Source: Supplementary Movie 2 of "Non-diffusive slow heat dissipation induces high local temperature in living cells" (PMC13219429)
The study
The authors map temperature inside living cultured cells with a fluorescent polymeric thermometer (FPT) and high-speed fluorescence lifetime imaging, use a focused infrared laser (1480 nm) as a controllable local heat source, and compare what they measure with heat conduction.

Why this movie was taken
It shows the method for tracking the temperature distribution across one whole cell during and after local heating. A single COS7 cell was microinjected with FPT. Colour is the fast fluorescence lifetime (mean photon arrival time), from about 5 ns (dark blue) to nearly 9 ns (dark red); a longer lifetime means a higher temperature. The uniform dark blue surround is outside the cell. The text links this movie to a 1 s irradiation at 0.55 mW; the laser position and on/off times are not marked in the first and last frames. To gain photons, repeated heating runs of the same cell were averaged. One panel, coarse pixels, printed clock from 0 to 6.713 s, about 0.137 s per frame. No scale bar.

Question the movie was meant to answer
How does the lifetime map across the cell change, in space and time, when local laser heating is applied and stopped?

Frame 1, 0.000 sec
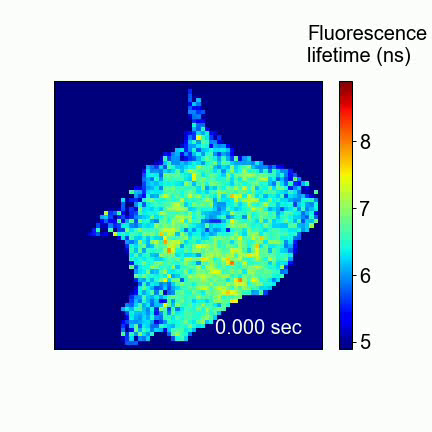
This is a single COS7 cell, a flat, spread fibroblast-like monkey kidney cell, with microinjected FPT reporting temperature from inside. In thermometers of this type, the polymer chain is extended and hydrated when cool, and water quenches its fluorophore; warming makes the chain shrink and shed water, so the lifetime lengthens (PMC4333297). Water absorbs the 1480 nm laser strongly, so the experiment can impose a brief local heat source and ask how heat spreads through the crowded cell interior and how it leaves. Conduction in water crosses tens of micrometres within milliseconds to tens of milliseconds, faster than one frame here. Crossing is not settling, though: if the beam heats a column of water, the surroundings could keep warming for a second or so, so a slow rise or decay would not by itself mean unusual heat flow.

The cell appears to be at its unheated baseline: most of the body reads about 6.3 to 7.2 ns, with no focal peak grading outward as a heat source would produce. Isolated long-lifetime pixels are probably photon noise. The thin margins and protrusions read shorter, about 5 to 6 ns, probably because little FPT there lets background weigh on the estimate rather than because they are colder. A small short-lifetime patch near the centre could reflect an organelle or local FPT environment; without a nuclear marker I cannot assign it. Heating should therefore be judged against each region's own baseline.

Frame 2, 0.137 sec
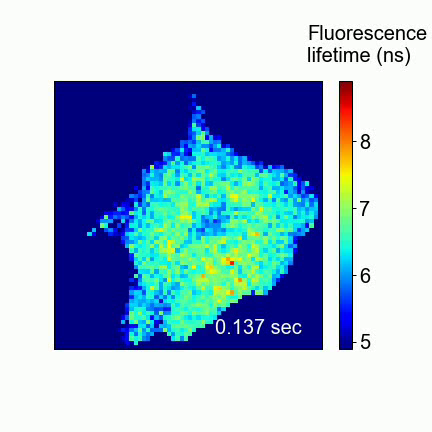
The cell remains at its unheated baseline. Its body still reads about 6.3 to 7.2 ns, and no region lengthens as a coherent peak grading outward. Heat conducted through water would have crossed much of the cell within one frame, so the laser has probably not yet begun to warm it appreciably. The changes at the thin protrusions are scattered and fit photon-poor FPT signal better than cell movement in 0.14 s.

What repeats is informative. The short-lifetime patch near the cell centre persists, so it is a standing feature of the cell, probably a compartment or local environment that sets FPT's hydration differently, though a steady temperature difference cannot be excluded from this map alone. I should also refine my earlier note: a few long-lifetime pixels between this patch and the nearby cell edge recur in place, so they may reflect fixed local FPT surroundings, such as small clusters, rather than noise alone. Others fade, as noise would.

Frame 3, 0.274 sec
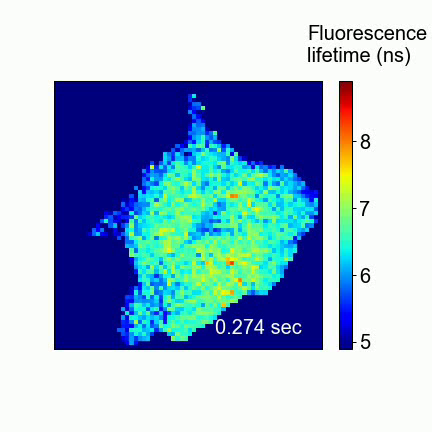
The cell is still at its unheated baseline. FPT in the body keeps the same lifetime range, and no part of the cell lengthens as a peak grading into its surroundings, so the laser has probably not yet delivered appreciable heat.

The third frame strengthens the case for fixed differences in FPT's surroundings. The same few long-lifetime pixels between the central patch and the nearby cell edge reappear in place, while their immediate neighbours stay near 7 ns. A steady hot spot that small is unlikely, because conduction would spread its heat into neighbouring cytoplasm; locally collapsed or clustered polymer is a likelier guess. A pair of pixels on the other side of the central patch now reads near 8 ns, up from about 7.5 ns, but a change this isolated is within the flicker and is not evidence of heating. The short-lifetime patch also persists, its ragged outline varying only at the pixel level.

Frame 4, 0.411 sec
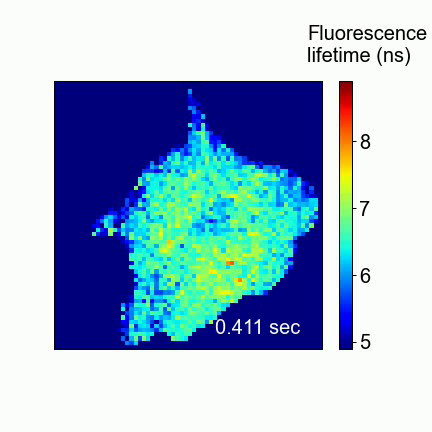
The cell is still at its unheated baseline: FPT across the body keeps its earlier lifetime range, and no region has lengthened together into a peak with a surrounding gradient.

The isolated pair beyond the central patch that read near 8 ns has come back to about 7.4 to 7.5 ns, as photon noise would, but not to its surroundings, which read about 6.5 to 6.9 ns. It has stayed at or above about 7.4 ns in all four frames, so it is probably another spot with a standing offset in FPT's environment. Of the long-lifetime pixels between the patch and the nearby cell edge, two sites stay near 8 ns in the same places, while those closest to the edge read about 7.5 ns or below. My earlier reading therefore holds most firmly for those two sites, where FPT is probably clustered or less hydrated. The broad region around them also stays slightly longer in lifetime, near 7 ns, than much of the cell; without a marker it could be cytoplasm or nucleus. Because this difference was already present, it belongs to the baseline and should not be counted as laser heating later.

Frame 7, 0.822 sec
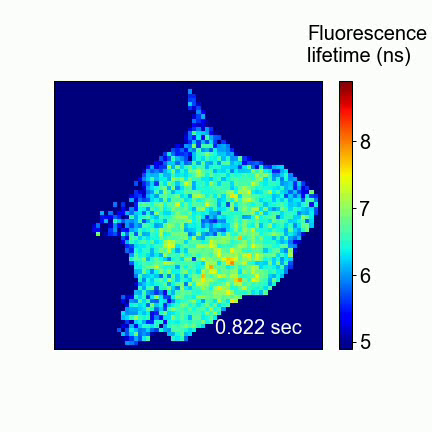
The cell is still at its unheated baseline through 0.82 s: FPT across most of the body stays at about 6.3 to 7.2 ns, the whole-cell average holds within about 0.01 ns of 6.45 ns, and no region lengthens into a graded peak. Conduction would spread laser heat across much of the cell within a frame, so heating has probably not begun.

The two long-lifetime sites between the central patch and the nearby cell edge persist near 8 ns, supporting a fixed local FPT environment. A few more pixels around them now reach 7.5 to 8 ns, but such pixels come and go singly, as noise would, within a region already slightly longer in lifetime. The pair beyond the central patch also stays around 7.3 to 7.6 ns, so standing differences are probably not confined to one area. The short-lifetime central patch persists too, giving a stable reference for judging heating.

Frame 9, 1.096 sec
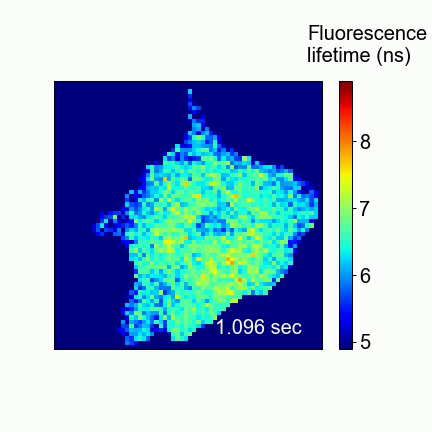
The cell is still at its unheated baseline at 1.1 s. FPT across the body keeps its earlier lifetime range, and no group of neighbouring pixels has lengthened into a peak that grades outward, as a continuously heated point would produce even with fast conduction. A few single pixels at about 7.5 to 7.7 ns now appear on the side of the central patch toward the small lateral protrusion, but they are scattered and their neighbours have not risen with them. That fits photon noise better than heat. The average over the whole cell, which would reveal even a faint diffuse warming, has not moved by more than about 0.01 to 0.02 ns from 6.45 ns.

The two long-lifetime sites between the central patch and the nearby cell edge remain, as does the short-lifetime patch. A cluster toward the lateral protrusion also holds near 7.3 to 7.5 ns, so this is probably another standing difference in FPT's surroundings, to be counted as baseline.

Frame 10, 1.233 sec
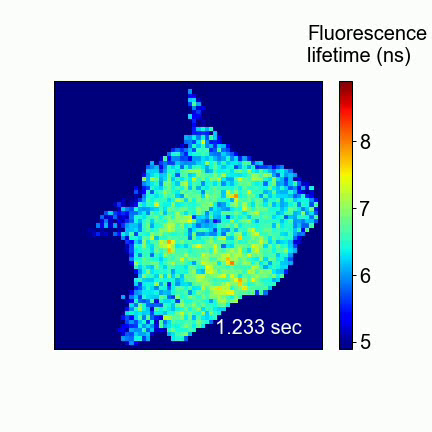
The cell is still at its unheated baseline at 1.23 s: FPT across the body keeps its earlier range, with no broad lengthening around a peak. The scattered pixels on the side toward the small lateral protrusion have mostly fallen back, which supports reading them as photon noise rather than the first laser heat.

The cluster there, already near 7.5 ns, now has a couple of pixels at about 7.7 to 7.8 ns. The rise is confined to those pixels: the small area containing them still averages about 6.8 ns, as it has since the start. Conduction would carry heat well past them within a frame, so this is flicker on a standing difference in FPT's surroundings rather than local warming. The pair on the far side of the central patch reads about 7.6 to 7.9 ns, still well above its neighbours, as expected of another fixed site. The short-lifetime patch and the two established long-lifetime sites persist.

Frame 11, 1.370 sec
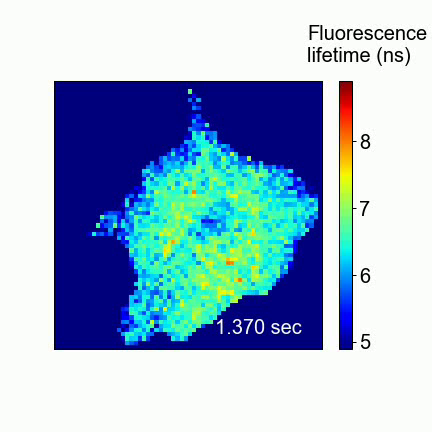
The cell is still at its unheated baseline at 1.37 s: FPT across the body keeps its earlier range, and no neighbourhood has lengthened together around a peak. The cluster toward the lateral protrusion has not grown. It now has one pixel near 7.8 ns, with neighbours at about 7.5 ns or below, and the area around it averages slightly less than before. A point under continuous heating should have held or risen, so flicker on a standing difference in FPT's surroundings is the better reading.

The pair on the far side of the central patch reads about 7.4 to 7.5 ns, down from the previous frame but still some 0.8 ns above its neighbours. It has averaged about 7.5 ns so far, so it behaves as a third fixed site that flickers, weaker than the two between the patch and the nearby edge, which remain near 8 ns. In the central patch, a few pixels read near 5.5 ns, as some have in earlier frames. This is probably noise where FPT signal may be low, since cooling confined to so few pixels would be erased by conduction.

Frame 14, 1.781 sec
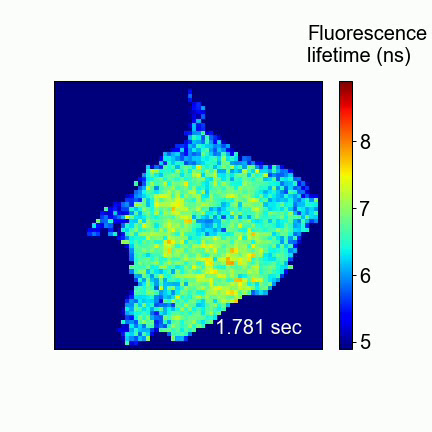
The cell has begun to warm. For the first time a neighbourhood lengthens together: between the central patch and the margin on the lateral-protrusion side, the typical FPT lifetime shifts from about 6.6 to about 6.9 ns, with its longest pixels at 7.3 ns or more. The rise is weaker farther out, and much of the opposite side stays near 6.4 to 6.5 ns. This region was still at baseline at 1.644 s, so the change appeared within one frame. A broad rise grading outward is what conduction from a local laser source would give, with warmed FPT probably collapsing and shedding water. Averaged over the whole cell the lifetime gains about 0.12 ns, far more than its frame-to-frame flicker of under 0.01 ns.

The short-lifetime patch persists but takes part, lengthening from about 6.05 to about 6.25 ns, more than it has flickered so far. The two fixed sites near the opposite edge barely change, so they do not mark the source. The increase is modest, perhaps because the laser came on partway through this frame.

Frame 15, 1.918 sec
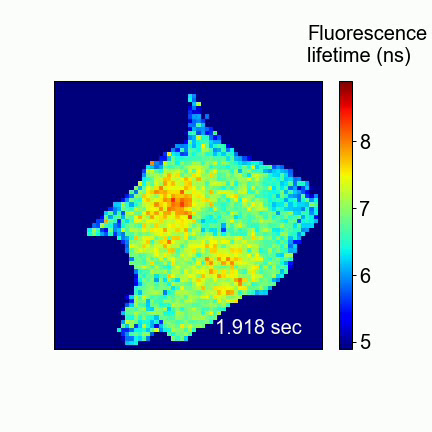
Local laser heating is now confirmed: the rise has grown into a peak rather than falling back as flicker would. In the cytoplasm between the central patch and the lateral-protrusion margin, FPT lengthens from about 7 to 7.5 ns to about 8 to 8.3 ns. It grades to about 7.5 ns around that point and 6.5 to 7 ns toward the opposite margin. The source therefore probably sits at this peak, where warmed polymer collapses and sheds water.

The warming reaches well beyond it. The central patch lengthens from about 6 to about 6.5 ns yet stays below its surroundings, so FPT there responds to heat on top of a standing offset. Cytoplasm around the two fixed sites also rises modestly, so its high values combine baseline and spread heat.

The two-step rise fits a laser switched on partway through the previous frame, but a slower component beyond simple conduction remains possible. Whether the peak now levels off will help separate them.

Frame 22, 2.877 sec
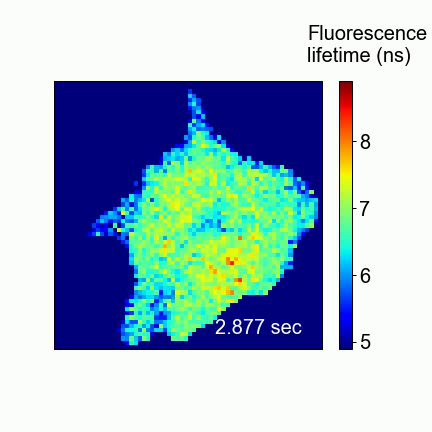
Over this interval the cell heats further, then loses most of the heat abruptly. FPT at the peak lengthens from about 8.2 ns to about 8.7 ns by 2.60 s, while even the far margin gains about 0.3 ns more. The small lateral protrusion warms too, from an unheated 5.8 ns to nearly 7 ns, so its short baseline did not mean FPT there was unresponsive. The rise slows, with no further gain by 2.74 s. By 2.877 s the peak has dropped to about 7 to 7.5 ns and the whole cell keeps only about a third of its excess, so the laser probably switched off within this frame, consistent with a 1 s pulse.

A partial first frame cannot explain the continued climb, so a slower component follows the fast one. It could be heat building up in the cell or in the water along the beam, which conduction alone may produce, or gradual FPT relaxation; the map cannot separate these. The fast drop fits conduction carrying heat away, and it flattens the gradient: the excess left at the former peak, about 0.4 ns, is now little more than the 0.25 ns at the far margin.

The central patch had climbed to about 6.9 ns, gaining as much as the area around it, and falls back to about 6.35 ns, still warm. The two fixed sites stay above 8 ns without the hot spot, supporting a local FPT environment.

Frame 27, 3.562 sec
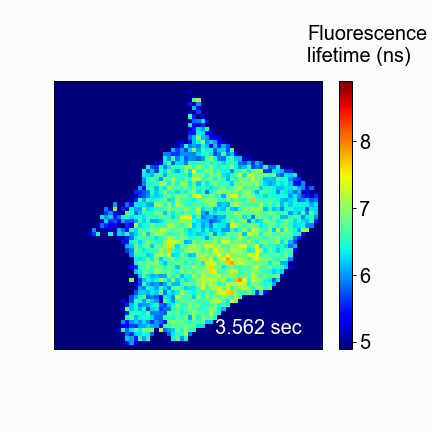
The cell sheds most of its remaining warmth, first quickly and then slowly, but is not quite back to its unheated baseline. FPT around the former peak, between the central patch and the lateral-protrusion margin, falls from about 7 to 7.5 ns to about 6.7 to 7 ns by 3.014 s, and the gradient centred there is gone. Part of that step could come from the laser switching off partway through the 2.877 s frame. After that the decline is slow: the whole-cell average exceeds its baseline of 6.45 ns by about 0.13 ns at 3.014 s, 0.09 ns at 3.288 s and still 0.07 ns at 3.562 s, about nine times its frame-to-frame flicker.

This later excess is spread across the cell, including the far margin, and does not centre on the former source. It therefore probably reflects diffuse residual heat leaving the cell and its surroundings, or FPT slowly rehydrating. It broadly mirrors the slow part of the heating.

The fixed sites fall from above 8 ns to about 7.9 ns, so their 2.877 s values probably still included some heat on top of their standing offset. The central patch reads about 6.2 ns, also slightly above its unheated 6.05 ns.

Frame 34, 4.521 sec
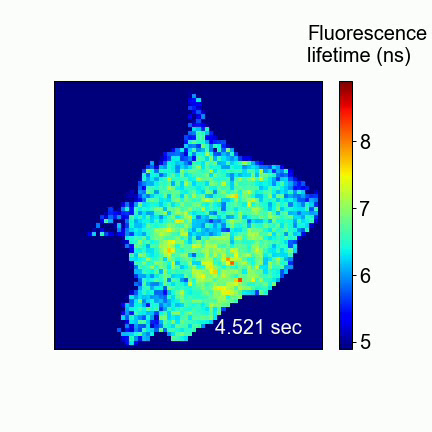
The cell completes its return to within about 0.02 ns of its unheated baseline, with no second heating and no sign of a lasting thermal imprint. The slow cell-wide decline continues through this interval: the whole-cell average excess falls from about 0.07 ns at 3.562 s to about 0.03 ns by 4.0 s and 0.02 ns at 4.521 s. It is too small to see in any single region, but it shows that the last diffuse heat, or the last FPT rehydration, outlasts the laser by more than a second. FPT across most of the body reads about 6.3 to 7 ns.

The cluster toward the lateral protrusion still holds near 7.3 to 7.7 ns. Trapped heat is an unlikely cause, because this cluster was there before the pulse and conduction would erase so local a warm spot within a frame.

The two fixed sites near the opposite edge persist at about 8 to 8.4 ns without rising together with their neighbours, and the central patch stays near 6.1 ns. That the same pattern survives heating suggests FPT responded reversibly and that its local surroundings, whatever sets them, were not visibly altered.

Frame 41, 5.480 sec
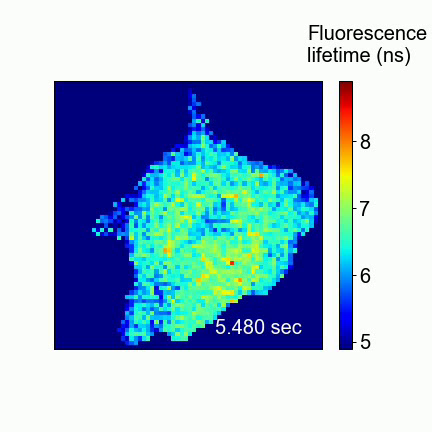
The cell stays at about its unheated baseline, roughly 2.6 s after the laser probably switched off, with no renewed heating. FPT through most of the body still reads about 6.3 to 7.2 ns, and the former peak shows no graded warm zone. The whole-cell average settles within about 0.01 ns of its pre-pulse value by about 5 s, apart from a single-frame flicker, so any slow component left from the pulse, whether diffuse heat or polymer rehydration, is now too small to resolve.

The cluster toward the lateral protrusion fades to near its surroundings and then returns to nearly 8 ns in a pixel or two. That coming and going, with no broader rise around it, argues further against retained heat and fits noise on a standing difference in FPT's surroundings.

Of the two fixed sites, the inner one stays near or above 8 ns, while the one closer to the edge briefly drops to about 7.4 ns around 4.93 s and then returns. Both flicker by a few tenths of a nanosecond, as single pixels do elsewhere in the cell. The central patch persists near 6 ns, though with a ragged outline, as expected if FPT's local surroundings remain unchanged.

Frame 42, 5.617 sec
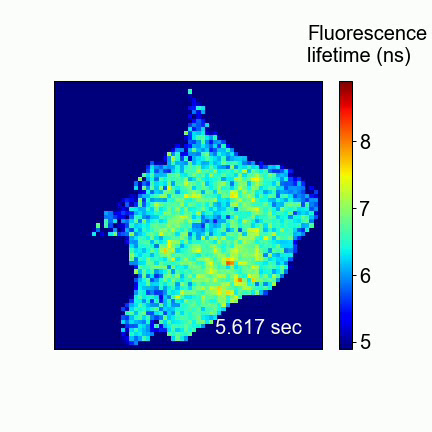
The cell did not visibly change and stays at its unheated baseline, about 2.7 s after the laser probably switched off. FPT through most of the body still reads about 6.3 to 7.2 ns, and the cytoplasm that held the heating peak shows no graded warm zone. Its cluster toward the lateral protrusion slips from nearly 8 ns to about 7.5 to 7.8 ns, which is within its usual flicker.

Both fixed sites near the opposite edge are present at about 8 to 8.4 ns. The inner one now spans two adjoining pixels at a slightly lower value than its single pixel before, probably noise or a tiny shift of a small FPT-rich or less hydrated spot, not spreading heat, since the cytoplasm around it stays near 7 ns. The central patch remains near 6 ns, so the pre-pulse pattern still holds, consistent with a reversible FPT response.

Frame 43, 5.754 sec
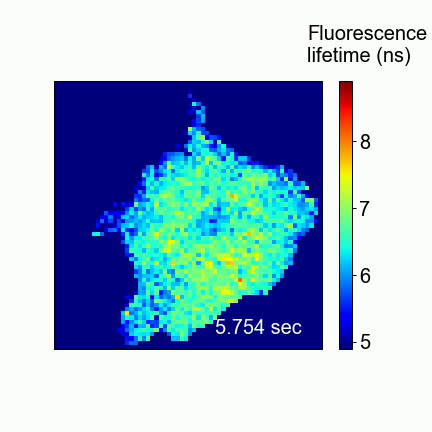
The cell did not visibly change and remains at its unheated baseline, about 2.9 s after the laser probably switched off. FPT through most of the body still reads about 6.3 to 7.2 ns, and the cluster toward the lateral protrusion sits near 7.5 ns with no graded warm zone around it, so neither renewed heating nor retained heat is evident.

The inner fixed site slips from about 8.2 to about 7.7 ns, while the site closer to the edge holds near 8 ns. Both probably flicker with photon noise on a standing local offset. The central patch stays near 6 ns; its lowest pixel, near 5.5 ns, is no lower than in earlier unheated frames and too isolated to be real cooling.

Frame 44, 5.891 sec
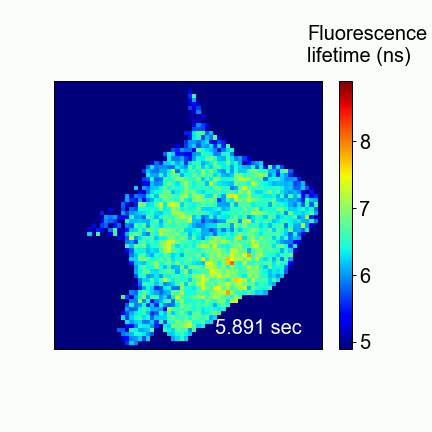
The cell did not visibly change and stays at its unheated baseline, about 3 s after the laser probably switched off. FPT through most of the body still reads about 6.3 to 7.2 ns, and the cluster toward the lateral protrusion holds near 7.3 to 7.5 ns with no graded warm zone around it.

The two fixed sites near the opposite edge trade places: the inner one returns to about 8.2 ns, while the one closer to the edge falls to about 7.4 ns. Opposite changes in such close neighbours cannot come from shared warming or cooling, which conduction would impose on both, so they support photon noise on standing offsets in FPT's surroundings. The lowest pixel of the central patch in the previous frame has returned to roughly 6 ns, as noise would, and the patch itself persists.

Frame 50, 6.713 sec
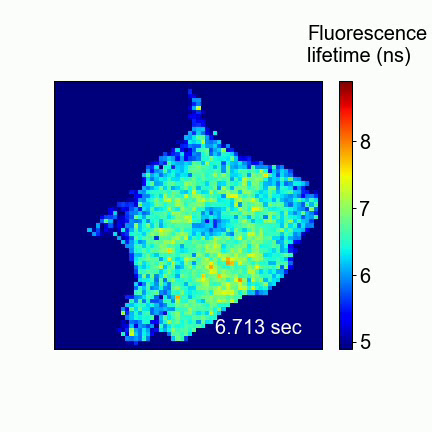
The cell ends the movie at its unheated baseline, some 3.8 s after the laser probably switched off. FPT through most of the body still reads about 6.3 to 7.2 ns, the whole-cell average matches its pre-pulse value within about 0.01 ns, and no graded warm zone remains at the former heating peak. The cluster toward the lateral protrusion reaches nearly 8 ns around 6.3 to 6.4 s, then fades by 6.713 s without its neighbours rising, so it fits flicker rather than retained heat.

The inner fixed site stays at about 7.7 to 8 ns and the one closer to the edge at about 7.7 to 7.9 ns. The central patch stays near 6.1 ns, so the standing pattern of FPT surroundings outlasts the pulse almost unchanged.

One caution on my reversibility reading: because repeated runs were averaged, a lasting change after the first pulse could be hidden in both the before and after maps. What the movie does support is fast warming and cooling around a local source, each followed by a smaller, slower component whose origin, heat or polymer relaxation, remains unresolved.

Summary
FPT reports warmth inside this flat COS7 cell: in such thermometers, warming makes the polymer shrink and shed quenching water, lengthening its lifetime (PMC4333297). From 0 to 1.644 s the cell stayed at an uneven but stable baseline, mostly 6.3 to 7.2 ns, averaging 6.45 ns. At 1.781 s, the area between the central patch and the lateral-protrusion margin began to lengthen together. By 1.918 s a peak of about 8 to 8.3 ns graded down toward the opposite margin, which had also begun to warm. The peak climbed to about 8.7 ns by 2.60 s, then levelled off by 2.74 s. At 2.877 s it had dropped to about 7 to 7.5 ns, so the laser had probably just gone off. By 3.014 s the gradient was gone, but a cell-wide excess of about 0.13 ns remained; it faded slowly, to 0.07 ns at 3.56 s and 0.02 ns by 4.5 s. The cell then held its earlier pattern to 6.713 s, so FPT responded reversibly as far as averaged runs can show.

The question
The movie answers this clearly in outline and partly in mechanism. Heating produces a local peak with a graded warm zone that reaches across the cell (1.781 to 2.74 s); stopping it collapses the peak within one to two frames. Both phases have a fast part and a smaller, slower part: the climb after the first full frame of heating has a time constant of about 0.3 s, and the cell-wide tail about 0.8 s. Heat crosses the cell faster than one frame, but that does not rule out conduction for the slow part: by my estimate for plain water, a point source would settle almost at once, whereas a column heated along the beam would climb and fade over about this time. Slow heat exchange in the cell, or slow polymer relaxation, also remain possible. Frame rate, unmarked laser timing, missing scale and averaging prevent choosing between them.

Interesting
First, a small central patch stays near 6.1 ns unheated and rises to about 6.9 ns during the pulse, gaining as much (0.8 ns) as the ring around it (0.7 ns). It therefore warms normally on top of a standing offset. It could be an organelle or a low-FPT region where background biases lifetime. I am confident of its response, not its identity. Co-label nucleus and organelles, map FPT intensity and calibrate lifetime there in situ.

Second, long-lifetime sites persist, two near 8 ns on the far side of that patch from the heating, within a broader region near 7 ns, and a weaker third near 7.5 ns elsewhere beside the patch. I am sure of the pattern. Clustered polymer is likelier than steady hot spots, which conduction would erase. The broad region could be cytoplasm or the nucleus: other FPT work reported nuclei about 1 °C warmer than cytoplasm in mammalian cells, and warmer centrosomes and mitochondria (PMC4333297). Co-label these, change metabolism and use a temperature-insensitive control polymer.

Third, the peak's slow rise and the cell-wide slow fade may share a cause; this is tentative. The paper's other whole-cell movies show similar tails, about 0.7 s after a 1 s pulse and 0.8 s after a 5 s pulse, and the longer pulse keeps warming the cell slightly and leaves a larger tail, as slowly stored heat would. In its cell-free liposome movie, rhodamine B dims about 6% and nearly all of that comes within about 0.1 s, so the slow rise may be larger in cells or with FPT; probe, sample and possibly power differ. Related polymer shells on nanoparticles collapse in under a microsecond and reswell in over 100 microseconds (PMC11029799), which makes slow single-chain relaxation a less likely cause, though not in crowded cytoplasm. Compare FPT in buffer, crowded solution and fixed cells under identical pulses, using faster imaging and a second thermometer.

